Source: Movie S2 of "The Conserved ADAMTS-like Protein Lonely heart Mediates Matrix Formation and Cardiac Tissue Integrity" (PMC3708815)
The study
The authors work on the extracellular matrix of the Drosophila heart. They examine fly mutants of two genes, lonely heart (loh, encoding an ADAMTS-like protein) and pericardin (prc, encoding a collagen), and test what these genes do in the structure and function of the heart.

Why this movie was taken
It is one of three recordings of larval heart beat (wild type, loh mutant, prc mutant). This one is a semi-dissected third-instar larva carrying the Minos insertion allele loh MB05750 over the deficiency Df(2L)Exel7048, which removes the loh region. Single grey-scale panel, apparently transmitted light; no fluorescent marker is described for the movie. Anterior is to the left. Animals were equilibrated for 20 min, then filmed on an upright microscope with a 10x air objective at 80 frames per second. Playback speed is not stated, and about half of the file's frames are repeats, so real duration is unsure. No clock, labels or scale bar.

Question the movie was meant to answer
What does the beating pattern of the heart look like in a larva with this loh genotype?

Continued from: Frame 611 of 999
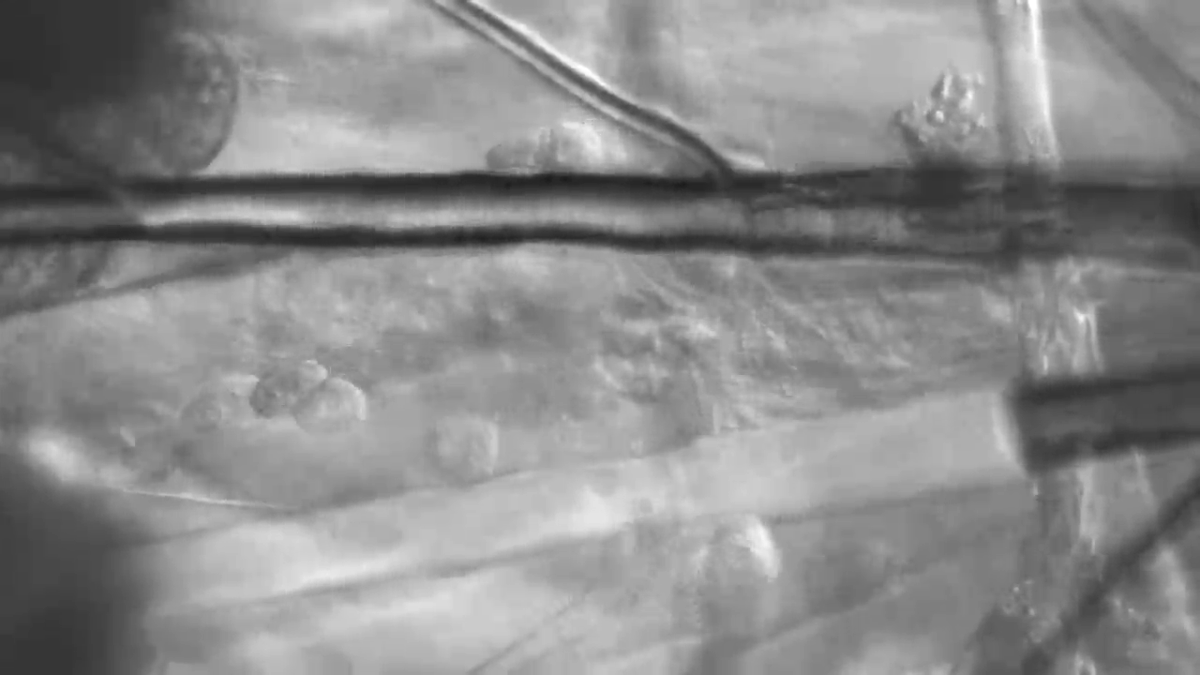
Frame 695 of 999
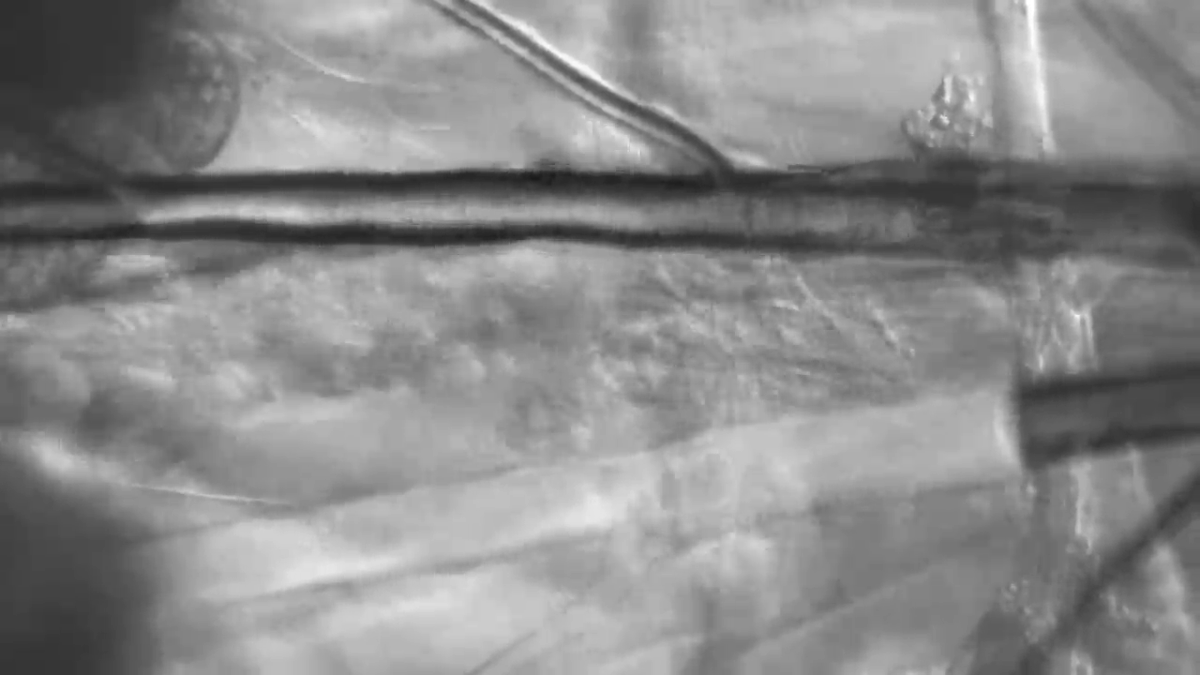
The heart contracts four times here, around frames 617, 643, 667 and 693, with pulls 24 to 26 frames apart, and is still displaced at 695. Between them, as at 625 to 639, 653 and 681, the nephrocyte-like cluster is sharp, so there is no pause.

The pull around 667 is the longest and carries the surroundings farthest: the tissue stays displaced from about frame 665 to 671, the pair beside the intact trunk almost disappears and even the trunk shifts slightly, while the cell beyond the flooded trunk stays sharp. At 693 to 695 that cell fades, and rounded bodies appear anteriorly beside the midline. The cluster was resting more anteriorly and farther from the intact trunk before 667 than before 693, so the contrast may reflect starting position and depth as much as contraction strength. Because the cluster's cells cannot be followed into the anterior bodies, these may be other nephrocytes brought into focus.

At 681 the cluster matches its position at 653, so elastic coupling still restores the tissue in this loh genotype. Lumen opening remains untraceable.

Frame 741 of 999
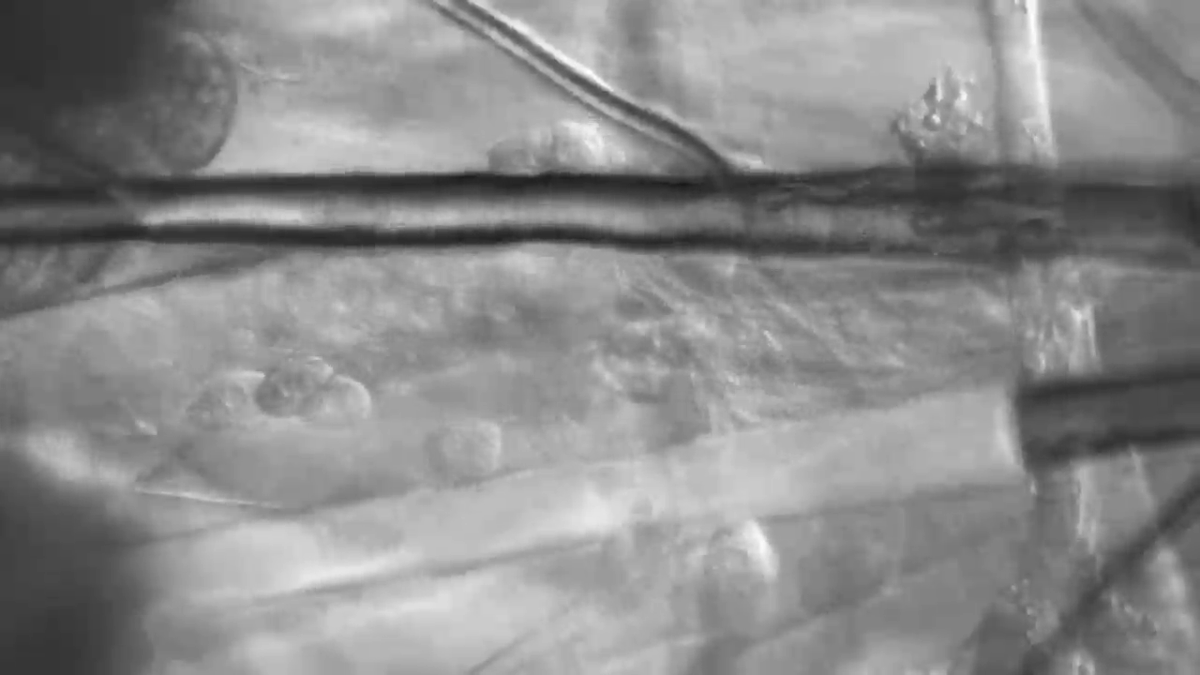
The heart completes another brief beat after its longest rest so far, then its surroundings ease slowly anteriorly. After recoiling by frame 697 to 703, the nephrocyte-like cluster holds almost still through about 721. At 725 to 729 it is lost and the single cell shifts posteriorly by more than its own width; both recover by 733. The displacement lasts about six frames, while the two pulls, at 693 and 727, lie about 34 frames apart, compared with 20 to 28 before. One long interval could be a slower pacemaker discharge or normal variation in a dissected larva.

From 733 to 741 the cluster moves anteriorly and away from the intact trunk in small, steady steps, while the cell beyond the flooded trunk becomes rounder and sharper. The trunk itself shifts slightly the same way, far less than the cells. No beat falls within this movement, so recoil overshoot is unlikely. Filling, tension elsewhere along the heart, or slow movement of the dissected body could each explain it.

Coupling and recoil clearly persist in this loh genotype, but the shift does not demonstrate lumen opening.

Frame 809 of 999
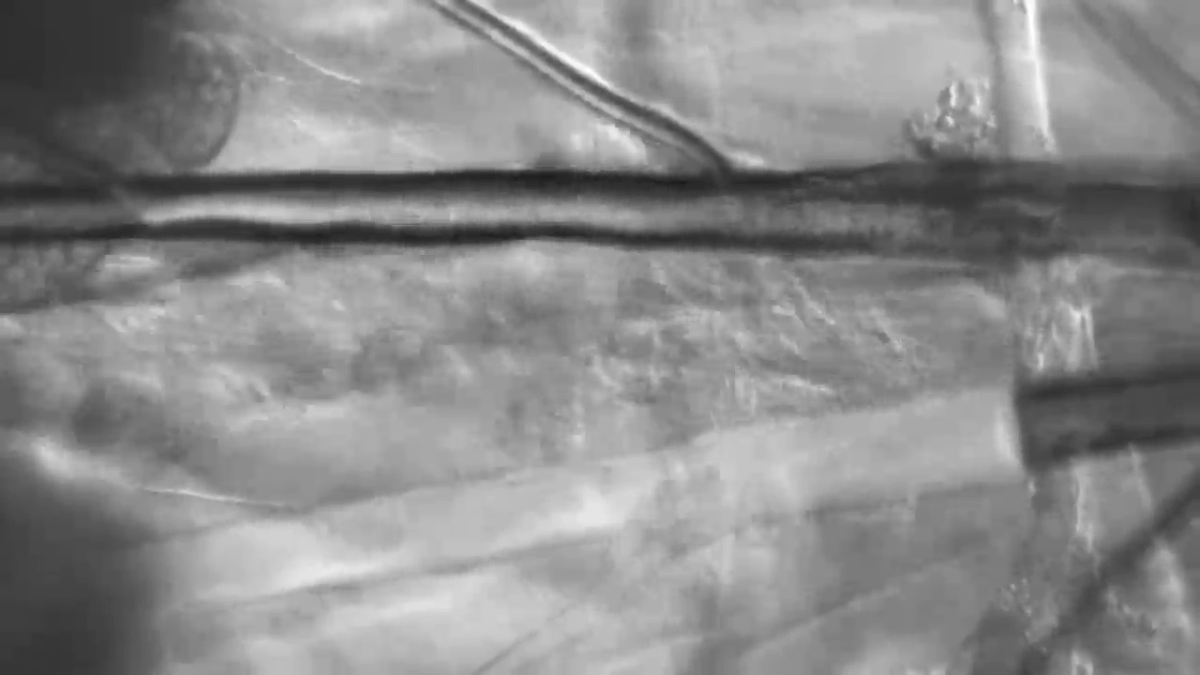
The heart contracts three times, around frames 751, 781 and 807, at spacings of 24 to 30 frames. Each pull takes the nephrocyte-like cluster out of recognisable focus, with the single cell carried posteriorly, and each recoils within a few frames. At 753, already recoiling, the cluster is displaced posteriorly by less than a cell's width while a separate rounded body is visible anterior to it; that body is therefore probably another nephrocyte dragged into view. At 809, dim bodies lie farther posterior, probably the cluster pulled farther and out of focus, and the cell beyond the flooded trunk disappears, although it stays visible through the 781 pull.

After both the 751 and the 781 pulls, the cluster starts nearer the intact trunk and then eases anteriorly and away from it; at 799 to 803 it nearly regains its frame 741 position just before the next pull. The shift seen at 741 thus recurs as a slow movement late in the cycle, which fits elastic return or refilling, though tension building before contraction fits too. Coupling persists in this loh genotype, but lumen opening remains untraceable.

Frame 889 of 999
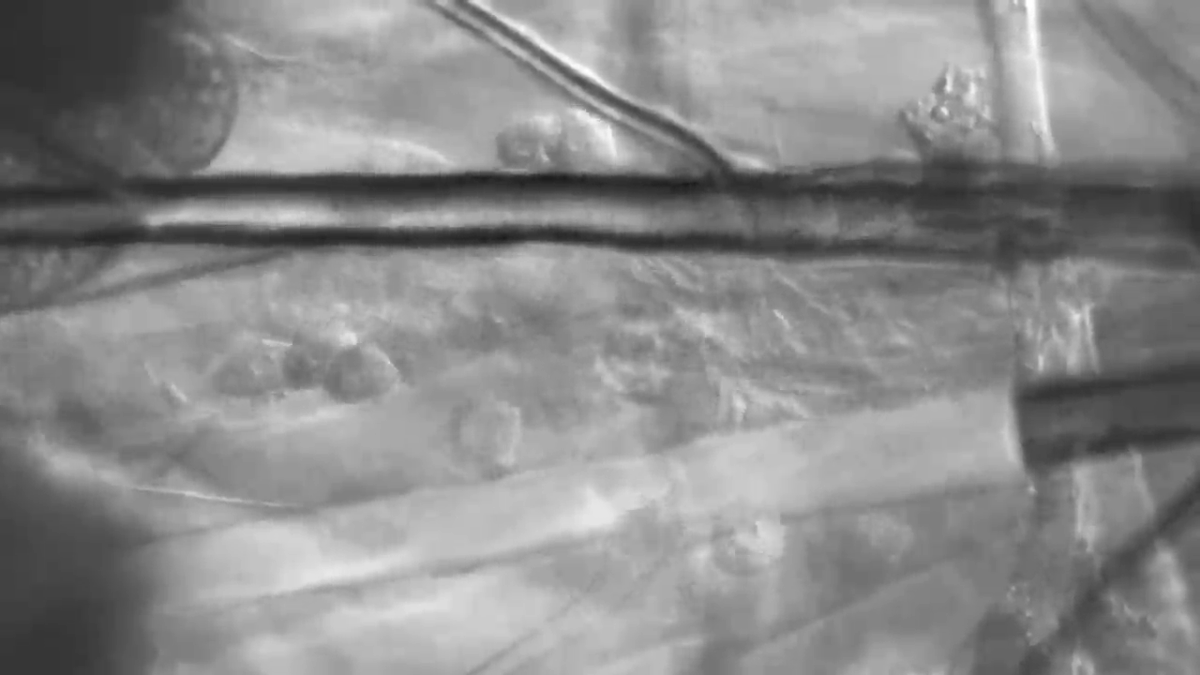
The heart finishes the beat seen at frame 809, beats again around 835 and once more around 869, so the pulls lie 28 and 34 frames apart, at the slow end of the range so far. At 833 to 835 the nephrocyte-like cluster dims and slips posteriorly, while a darker body emerges anteriorly and the trunks stay nearly still. At 867 to 869 the same tissue is pulled and the cluster is lost again, with recoil by 871 to 875. The pair beside the intact trunk fades less in these two pulls than around 807, consistent with a weaker contraction or a different starting depth.

The cluster swings slightly away from the intact trunk by about 823, then comes back before the 835 pull. Before the 869 pull it hardly shifts at all. The slow movement away from the trunk is therefore not a fixed part of every cycle, which weakens both simple refilling and a regular pre-contraction phase as its cause.

Tissue recoil persists in this loh genotype; lumen opening remains untraceable.

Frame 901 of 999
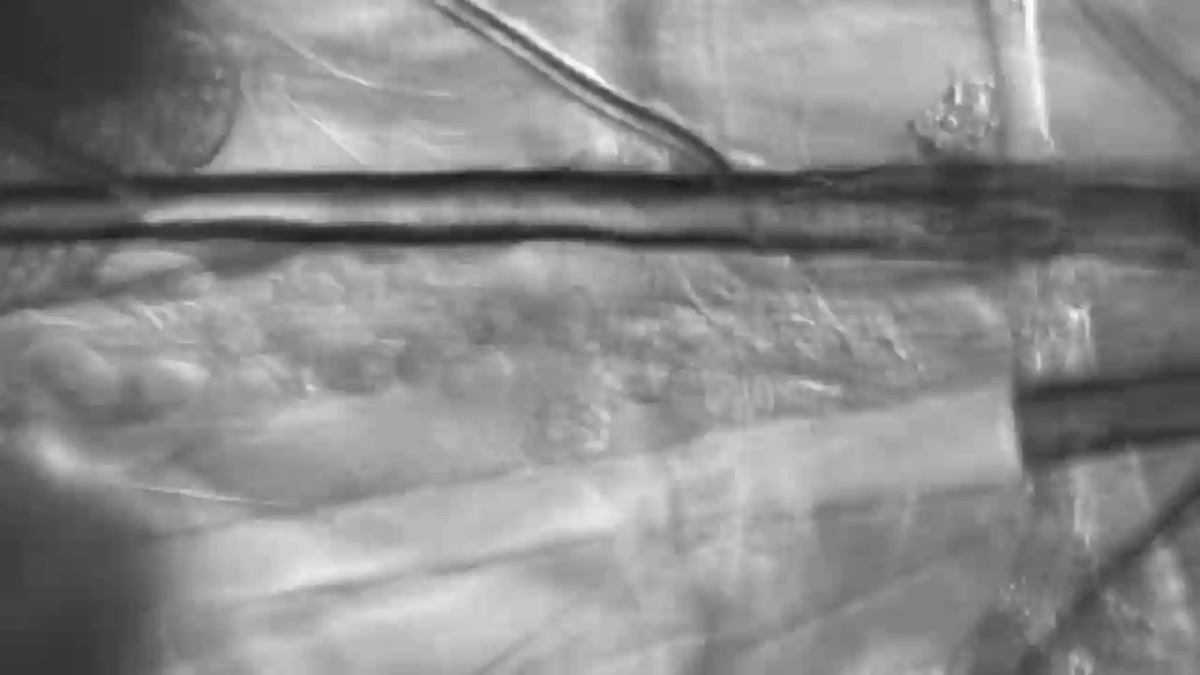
The heart starts another contraction between frames 897 and 899, about 30 frames after the last pull, and this time the onset is sharply resolved. The single cell beside the partly flooded trunk jumps posteriorly by more than its own width and barely moves further by 901, so nearly all the displacement comes in the first step, as expected for near-synchronous cardiomyocyte shortening. Rounded bodies, probably other nephrocytes, appear anteriorly, and several fine strands outside the intact trunk sharpen by 901. They could be alary muscle or matrix fibres brought into focus or tensed, while the trunks hardly move.

A smaller movement comes first: by 893 the nephrocyte-like cluster shifts anteriorly and away from the intact trunk, then starts back posteriorly by 897. Similar shifts preceded the pulls around 751 and 807, but not those around 727 and 869, so this is at most an occasional prelude. Final filling, contraction beginning elsewhere along the heart, or a slow movement of the dissected body could cause it.

Force transmission thus persists in this loh genotype, but lumen closure remains untraceable.

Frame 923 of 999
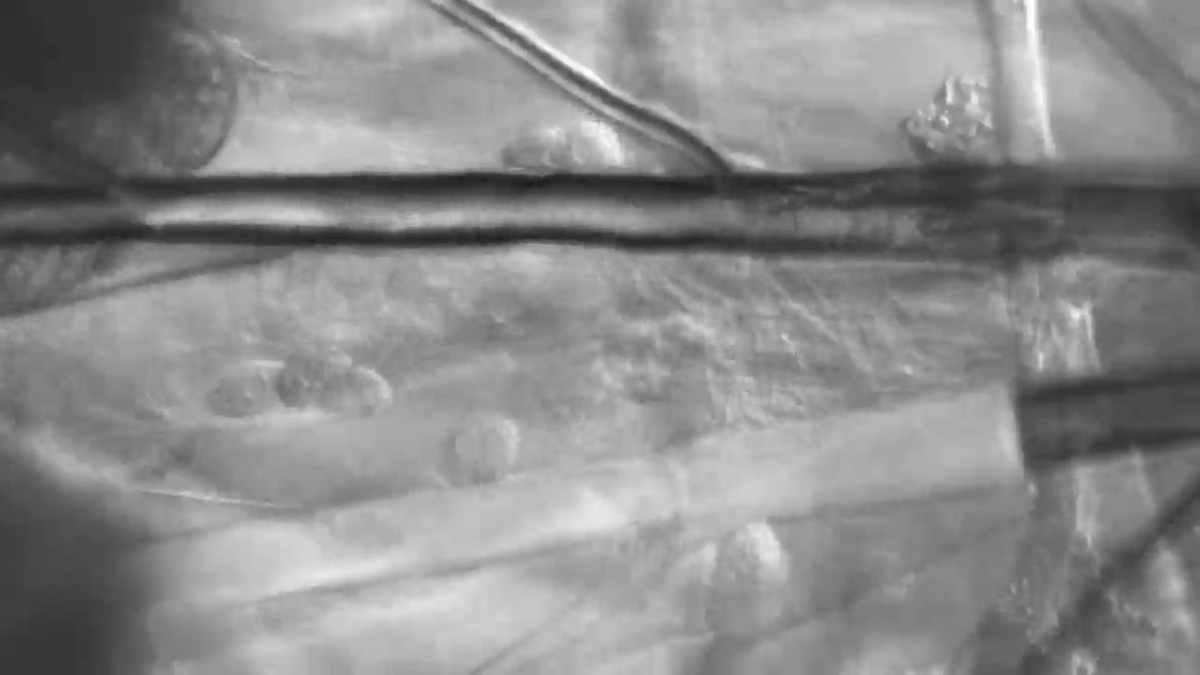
The heart completes the contraction that began near frame 898 and then rests. Recoil is fast: by frame 905 the nephrocyte-like cluster and the single cell are nearly back at rest, and the anterior rounded bodies and fine strands have faded, so those appear only with the pull. The cell beyond the flooded trunk regains its outline more gradually, perhaps because matrix there recoils more slowly or its depth changes.

The tissue then holds almost still from 908 to 917. Between 919 and 923 the cluster shifts anteriorly and away from the intact trunk in successive small steps, while the cell beyond the flooded trunk becomes rounder and sharper. This repeats the state seen at 893, about 30 frames earlier, so pull, quick recoil, plateau and a small late shift describe this cycle. Because some earlier beats came without the late shift, it is not yet a fixed phase; final filling or contraction elsewhere along the heart could cause it when it occurs. Elastic coupling clearly persists in this loh genotype, but lumen opening remains untraceable.

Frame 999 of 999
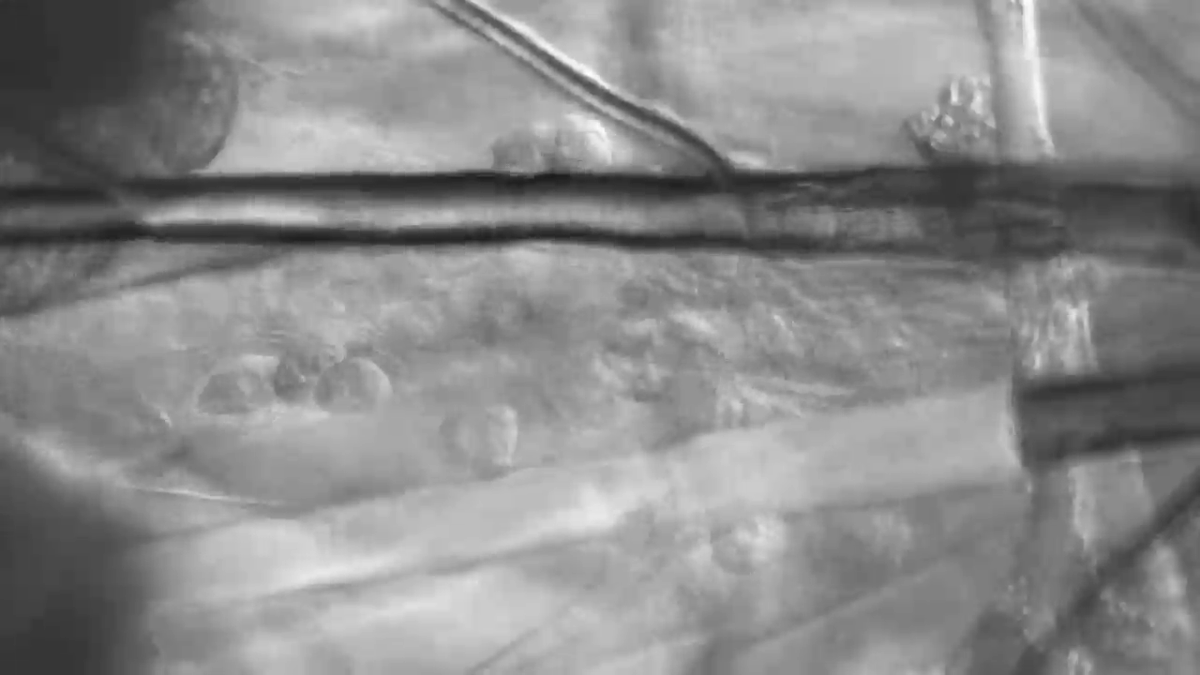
The heart is still beating as the recording ends, with three contractions in this interval, around frames 931, 961 and 991, about 30 frames apart. The late shift that began at 919 continues to 927, the nephrocyte-like cluster moving farther anteriorly and away from the intact trunk, and the pull follows directly at 929 to 931. In each beat the single cell between the trunks is carried posteriorly by more than its own width, the cluster loses its outline and lens-shaped or rounded bodies come into view anteriorly; recoil follows within about six frames.

By 999 the tissue has just recoiled from the pull at 991, so the cluster's position then is a fresh resting position, not the prelude to another beat, and the cell beyond the flooded trunk is small rather than round and sharp. Before 961 and 991 the anterior shift is smaller and slower than before 931, so it varies from beat to beat.

Overall, this loh heart beats repeatedly and still moves its surroundings, which recoil elastically, and its last beats are spaced more widely than its first. Because its walls were never traceable, these frames cannot show whether it opens fully or is partly detached.

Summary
The larval heart is a myogenic tube whose cardiomyocytes shorten to pump hemolymph forward. Matrix and alary muscles suspend it, link it to pericardial nephrocytes and help it reopen. Here beating is inferred from surrounding tissue because the heart walls were not traceable. The probable nephrocytes between the tracheal trunks were repeatedly pulled posteriorly and out of focus while the trunks hardly moved, which favours the heart over body-wall muscle. The tissue was pulled 39 times, from frame 13 to frame 991, with no pause. Each pull displaced it for roughly four to six frames, a little longer around 667, and it then recoiled within a few frames. Pulls came 20 to 28 frames apart up to frame 693 (mean about 24), then 24 to 34 apart (mean about 30), so the beat slowed late in the recording. Between beats the resting cells drifted slowly, mostly posteriorly in the first 400 frames and mostly anteriorly after about 570.

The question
The movie answers this partly. The heart in this loh genotype most likely beats continuously and fairly rhythmically, with a quick pull, recoil and a longer rest; frames 897 to 905 resolve one cycle best. By the same measure, the wild-type recording shows beats about 20 frames apart with less variation (coefficient of variation about 8%, against 13% here), while the prc recording is far less regular and includes a near-still stretch of about 75 frames (451 to 527). If all three files run at one rate, this loh heart beats somewhat more slowly than the wild type but without the disorder of the prc heart. Each is one animal, and unknown playback speed prevents a rate in beats per second. Without traceable walls, the movie cannot show lumen diameter, complete opening, wave direction or detachment. Moving nephrocytes show that some force is transmitted, not that suspension is normal.

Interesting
First, the presumed nephrocytes travel lengthwise by more than a cell's width in most pulls. In the wild-type recording nephrocytes lie in rows along a visible heart tube, and those tracked moved little lengthwise, at most a small fraction of that distance, with some moving modestly sideways. In third-instar prc mutants nephrocytes detach from the heart tube, with matrix defects resembling those of loh mutants (PMC5936059), so slack matrix could allow the long excursions; dissection, a different segment or depth could too. The movement is certain, the cause is not. Fast volumetric imaging of labelled cardiomyocytes, nephrocytes and Pericardin in wild type, mutants and loh rescue would test it.

Second, the nephrocytes often shift anteriorly and away from the intact trunk before a late pull (741, 799, 893, 927), but not before those at 727 or 869. Filling, contraction starting elsewhere or slow movement of the dissected body could cause it. Confidence is low; calcium imaging with tracked heart walls would test it.

Third, fine strands outside the intact trunk sharpen during pulls (513, 809, 901). They may be alary muscle or matrix fibres carrying force, or fibres moving into focus. Larval alary muscles end in matrix-rich fibres and are very deformable (PMC10822924), which makes the first plausible. Confidence is moderate for the association and low for identity. Muscle and matrix markers, then laser cutting during beating, would distinguish these.

